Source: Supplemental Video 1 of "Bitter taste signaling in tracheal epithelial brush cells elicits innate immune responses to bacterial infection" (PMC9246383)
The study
The authors stimulate brush cells, taste-receptor-bearing cells of the tracheal epithelium, with the bitter substance denatonium or bacterial molecules, and test whether this affects nerves, blood vessels and immune cells in the airway.

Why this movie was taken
It is the vehicle control for a companion denatonium movie. The trachea of an anaesthetised, intubated and ventilated Ly6G-GFP (lys-eGFP knock-in) mouse was exposed and the lamina propria imaged by in vivo 2-photon microscopy. Imaging was done before and 30 min after one inhalation of vehicle (HEPES-buffered, according to the related figure); the label does not say which, but it is probably after. Green: neutrophils (GFP). Blue: second harmonic generation (SHG), collagen fibres. No vessel channel is labelled here. Single panel, 20 frames; the clock runs 0:00 to 4:45, probably min:s, so about 15 s per frame. Scale bar 50 µm.

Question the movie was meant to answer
What do neutrophils in the tracheal wall do under vehicle treatment, in number, position and movement, as a baseline for comparison with denatonium?

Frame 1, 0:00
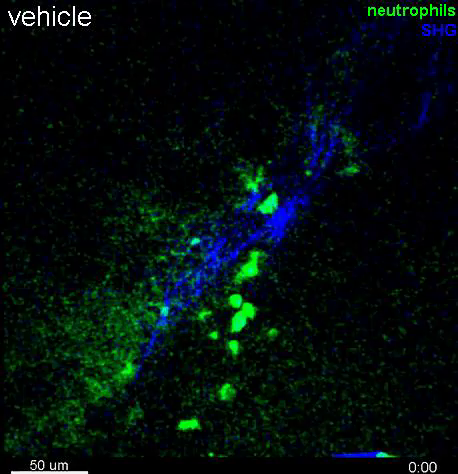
The tracheal lamina propria is a thin connective-tissue layer under the airway epithelium, carrying collagen, capillaries and venules, nerve endings and resident immune cells. Brush cells in the epithelium taste bitter and bacterial compounds. The study asks whether their signal reaches nerves and vessels and draws neutrophils out of the blood. In other tissues, recruited neutrophils roll, arrest and crawl on venule walls, then squeeze out and migrate through the matrix at roughly 5–15 µm/min. Here the brush cells have received no bitter stimulus, so the movie should show the baseline, including any effect of surgery, ventilation and imaging.

The wall already holds some neutrophils: about eight bright GFP-positive cells, roughly 8–15 µm across, plus several smaller or dimmer bodies that may be cells partly out of the focal plane. Because lys-eGFP also marks monocytes and macrophages more weakly, some dim ones may not be neutrophils. Most bright cells lie in a loose file beside the collagen band, three of them clustered, and one sits against the fibres. A file could mean cells inside a venule or along its outer wall, but vessels are unlabelled. Rounded and elongated shapes coexist, so some cells may be crawling; one frame cannot tell. The diffuse haze beyond the collagen is probably tissue autofluorescence.

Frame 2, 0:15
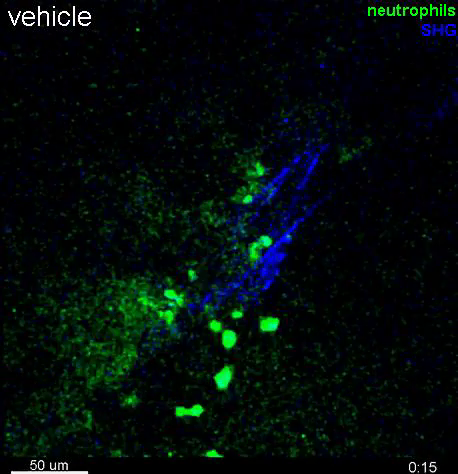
The tracheal wall itself has moved, and this probably accounts for most of the change. The densest stretch of collagen lies about 30 µm from its earlier place, and the band now separates into distinct fibres, so the tissue has both slid and moved through the focal plane. Ventilation, heartbeat or slow settling of the exposed trachea could do this. Collagen cannot crawl, and 30 µm in 15 s (about 120 µm/min) is far above the usual interstitial speed of neutrophils.

The neutrophil beside the fibres appears to have been carried with them by a similar distance. Other bright cells cannot be matched securely. The cluster of three is no longer recognisable, and the file is looser, which weakens the suggestion of a single vessel. The newly bright cells near the haze may simply have entered focus. The bright-cell count stays roughly similar, so there is no evidence of influx; crawling or rolling would have to be judged relative to the collagen.

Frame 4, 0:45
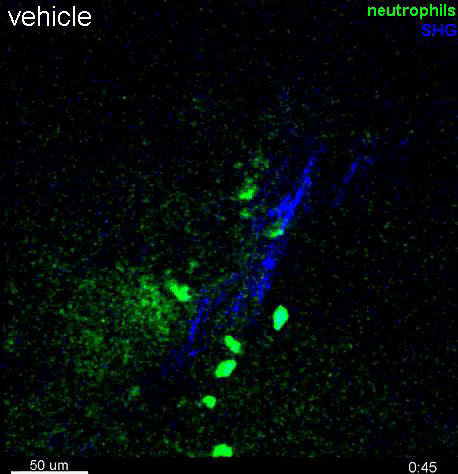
The larger neutrophils stay in this patch of wall, changing shape and shifting only short distances. Five can be matched, and most shift about 6–10 µm in roughly the same direction. The collagen pattern changes too much in the first 15 s to say how much of that is wall motion. In the second step the fibres stay within about 1 µm while two of the cells shift 4–6 µm, so the wall as a whole does not carry them then. Rolling neutrophils in other venules travel micrometres per second, so these are probably arrested on a vessel wall or already in the matrix.

One neutrophil departs from that shared motion. It closes on its neighbour from about 26 to 16 µm, mostly in the first 15 s, and then lengthens. Crawling is possible, but the apparent speed is high, so local tissue distortion may contribute. The dumbbell-shaped body separates and its dimmer part fades: either two cells, one leaving focus, or a retracting tail.

Two small bodies have also gone, probably out of focus, and no influx is evident.

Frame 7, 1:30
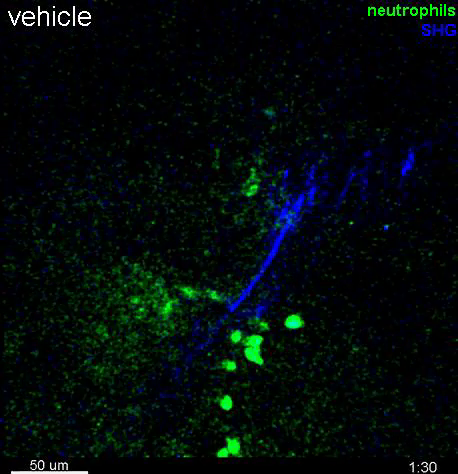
Two neighbouring neutrophils shift in opposite directions relative to the other cells, the best sign so far that cells here crawl. Three bright cells serve as reference: they drift about 7–11 µm the same way and keep their spacing within about 4 µm. The collagen moves only about 1–2 µm meanwhile, so this is not motion of the whole wall. Either the layer holding the cells slides past the collagen, or the cells crawl in parallel. Against the shared drift, the neutrophil nearest the collagen gains roughly 5–7 µm in 45 s, or 7–9 µm/min, a typical interstitial crawling speed. Its partner lags by a similar amount and shrinks in outline, so it may be crawling, leaving the focal plane, or both. The outermost cell rounds up, as a pausing neutrophil can, though a new optical section could look the same.

The leading cell gains a second lobe over successive frames, probably another neutrophil touching it or its own trailing body. Small bodies appear beside it only at 1:30, just as a long collagen fibre sharpens, so refocusing is likelier than arrival. More distant cells do not converge, which argues against swarming or clear recruitment under vehicle.

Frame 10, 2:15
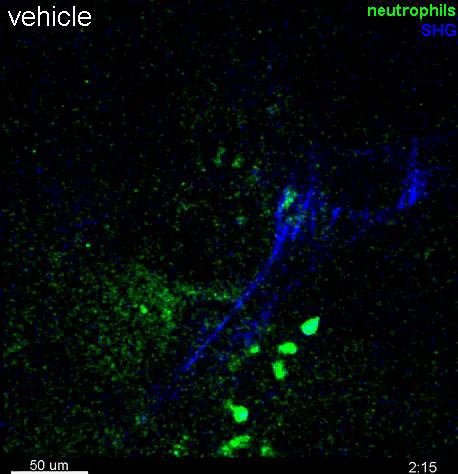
The two touching neutrophils advance together and then part, which strengthens the case for active migration here. The outermost cell and the nearest isolated cell of the file both shift 10–11 µm, but the collagen moves only about 2–3 µm, so this shared drift belongs to the cells or their layer rather than the whole wall. Beyond it, the leading lobe gains roughly 12 µm in 45 s and the trailing one about 8–9 µm, or 11–16 µm/min. Relative to the collagen the pair covers nearly 20 µm, over 20 µm/min, well above the roughly 8 µm/min median of neutrophils in infected skin (PMC2645696). Crawling combined with a sliding layer therefore seems likelier than crawling alone. The pair passes through a continuous crescent before splitting into bodies about 15 µm apart. My second lobe is therefore probably another neutrophil rather than a trailing body, unless a bridge left focus.

The leader closes on the outermost cell from about 28 to 21 µm. The isolated file cell shows a faint trailing extension, as a polarised crawling cell would, and the outermost one ends teardrop-shaped. Two approaching cells could simply share a path; the rest show no convergence. Small bodies fade and reappear as the collagen section shifts, so changing counts still suggest refocusing rather than recruitment.

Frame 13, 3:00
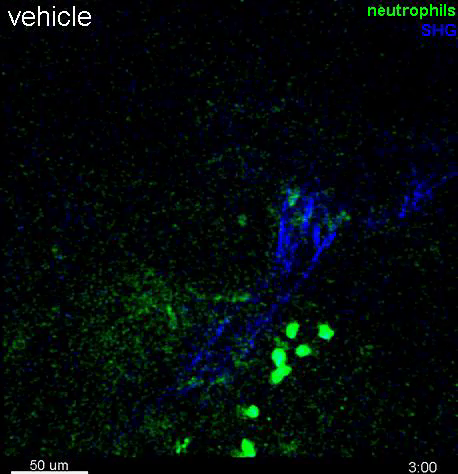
Neutrophils here rearrange their contacts, consistent with local crawling rather than entry from the blood. The outermost cell and the isolated cell of the file drift about 8–11 µm the same way, against about 2–3 µm for the collagen, so the cells' layer slides or they crawl in parallel. Beyond this shared drift, the small cell nearest the collagen gains roughly 8 µm in 45 s (about 10 µm/min). The former trailing partner lags by a similar amount, so the two close steadily from about 21 to 11 µm and touch. The small cell also brightens and enlarges, so its entry into focus may exaggerate this shift.

The earlier leader now largely keeps to the shared drift and hardly nears the outermost cell (21 to 19 µm), favouring a pause in its own advance over sustained attraction. An additional neutrophil brightens over about 30 s as the collagen section changes, moving with the group as it does. It came from another depth, through tissue motion or vertical crawling. The tighter group of five is therefore weak evidence for swarming or recruitment, and the more distant cells do not converge.

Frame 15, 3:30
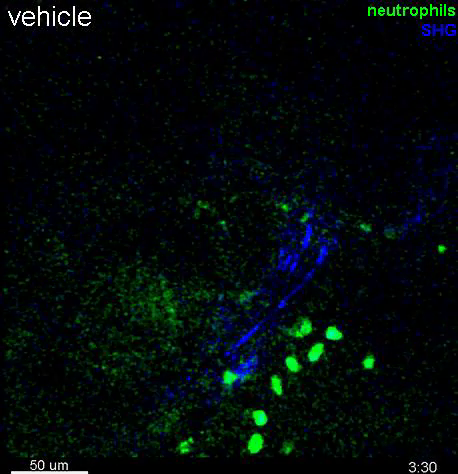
The touching neutrophils separate again, so their contact was brief, as expected when crawling cells cross paths rather than gather in a stable cluster. The outermost cell and the isolated cell of the file barely move sideways for 15 s, then both shift about 6 µm the same way. The collagen moves about 3 µm that way in the same step, so wall motion explains only part of it. Despite the shared drift, the pair's spacing grows from about 11 to 13 and then 18 µm. The elongated partner falls back most, roughly 9 µm in 30 s. That is slightly fast for interstitial crawling, so changing shape or local stretch may contribute.

Three more GFP-positive bodies become bright: one against the collagen, one beyond the group and a small distant one. Each was already faintly present 15 s earlier and brightens nearly in place as the collagen section changes, while the additional neutrophil from the last note dims. Tissue moving through the focal plane, perhaps with some vertical crawling, explains this better than influx from blood. The higher visible count is therefore not good evidence of recruitment under vehicle.

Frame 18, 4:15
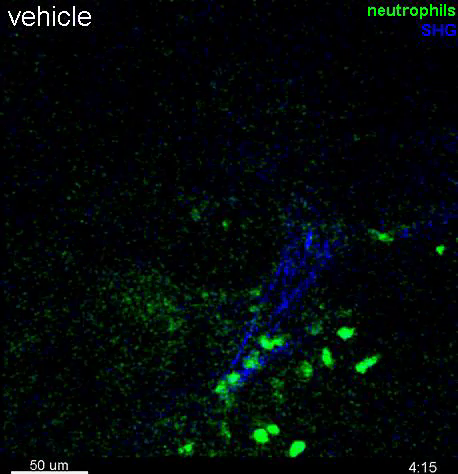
Neutrophils remain locally mobile, but the fuller collagen band is still not good evidence of recruitment. The outermost cell and its nearest neighbour in the file shift about 8 µm together, while the collagen moves only about 2 µm. This is again parallel crawling or a sliding layer, not the whole wall. The neighbour swings its long axis as it goes, perhaps by repolarising.

The isolated cell of the file departs from that drift. It and the cell beyond it close from about 17 to 11 µm in the first 15 s, then stay touching for 30 s. They are probably crawling, though the approach is fast enough for local stretch to contribute. That cell is therefore no longer a safe reference for shared motion.

A chain of GFP-positive bodies now lies among the fibres. Most brighten over 15–45 s nearly in place, while the lagging pair dims and the fibres change pattern, so a shifting optical section explains this best. The chain could follow a vessel or a matrix path; vessels are unlabelled. The cell beyond the group fades, then an elongated one appears there, possibly the same cell polarised.

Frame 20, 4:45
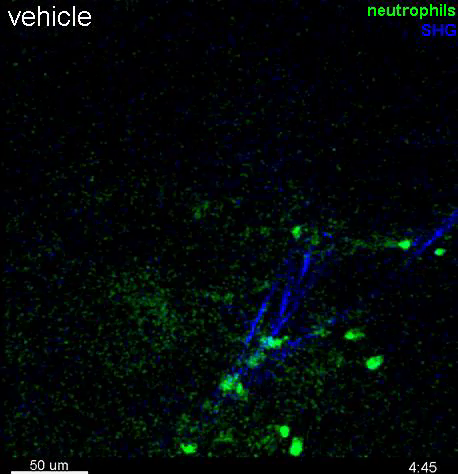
The neutrophils end the recording as a mobile local population, with no clear sign of influx. The two persistent cells farthest out beside the collagen shift about 5 µm together, more than the fibres' 1–2 µm. The outer one shortens from about 17 to 11 µm, as a pausing neutrophil can, though tilting would look similar.

The chain among the fibres shifts only about 1–3 µm, much as the collagen does, while its lower bodies rearrange, so most of these cells are probably lingering in the matrix or along a vessel there. The distant elongated cell is the clearest single traveller. It advances along a nearly straight line toward a small neighbour that stays within about 3 µm, and their gap falls from about 38 to 24 µm over both steps. It has been advancing since about 3:45, at roughly 23 µm/min on average, with a faint tail. That fits fast crawling along a fibre or vessel, though refocusing of a longer structure may contribute.

The larger touching cell and a file cell dim abruptly as fibres sharpen, so they probably left focus. A body brightening at the collagen's far end was already faintly present. Under vehicle, then, cells move, meet briefly and do not converge for long, though fluctuating focus prevents a firm count.

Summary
Brush cells in the tracheal epithelium sense bitter and bacterial compounds. The study asks whether their signal reaches the nerves, vessels and neutrophils of the lamina propria beneath. Here they receive only vehicle, and the wall already holds about eight bright GFP-positive cells at 0:00, mostly in a loose file beside the collagen. The wall jumps about 30 µm by 0:15. From 0:30 the collagen shifts only about 13 µm in all, yet the outermost cell and the isolated file cell each travel about 50–55 µm the same way, at roughly 12–13 µm/min. Either the layer holding these cells slides past the collagen, or they crawl in parallel.

Measured against neighbouring cells, some neutrophils probably crawl. At 0:45–1:30 one gains 5–7 µm on the shared drift. By 2:15 a touching pair has gained on it at about 11–16 µm/min and parted. Around 3:00–3:30 two cells meet and separate, and by 4:15 another pair touches. From 3:45 a distant elongated cell advances at roughly 23 µm/min past nearly stationary landmarks. From 3:30 to 4:45 more bodies brighten among shifting fibres while others dim, which suggests refocusing rather than arrival from the blood. The haze fades to about a quarter over the recording, which also fits a slow change of depth.

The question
The movie answers the question partly. Under vehicle, the wall holds a modest neutrophil population, with roughly five to thirteen bright bodies in focus at a time. They lie mostly beside the collagen, and some move locally and make brief contacts without sustained swarming; 0:45–2:15 and 3:00–3:30 show this best. In the companion denatonium movie, the same kind of count gives about three times as many, in dense groups already present at its start. That is one field each, with different focus and display.

Number is the weakest part, because the optical section shifts between 0:00, 3:30 and 4:45. Speed is also uncertain: the cells of the denatonium movie drift past the collagen in a similar direction, so some of this motion may belong to the preparation. Without a vessel label, cells inside venules cannot be told from cells in the matrix. Sampling every 15 s would miss rolling cells. Without the pre-inhalation recording, five minutes cannot show whether vehicle or surgery changed the baseline.

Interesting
1. Neutrophils touch and part within tens of seconds (2:15, 3:00–3:30). They may share a path or briefly signal to each other; shared paths seem likelier. Confidence is moderate for the contacts, low for signalling. Test: drift-corrected 3D tracking, comparing contact durations with randomised tracks, with and without blocking LTB4 receptors.

2. Two file cells some 70 µm apart travel about 50 µm in parallel, while the collagen and a chain of GFP-positive bodies among its fibres (4:15–4:45) hardly move. A sliding layer or displaced vessel could carry the first group, or they could crawl along a common cue; the chain could occupy a perivascular niche or include monocytes or macrophages. Confidence is high for the difference, low for its cause. Test: label vessels and nuclei of fixed stromal cells and track all three in 3D, then stain the region for Ly6G and macrophages.

3. Unstimulated wall already contains motile neutrophils. They may patrol normally, or the preparation may have drawn them in. The second is a real concern: in another two-photon study of mouse trachea, intubation caused rapid leukocyte accumulation and faster cells than an intubation-free setup (PMC5429620). Their presence here is clear, their cause unknown. Test: count extravascular neutrophils in tracheas fixed from untouched, sham-operated and ventilated mice.

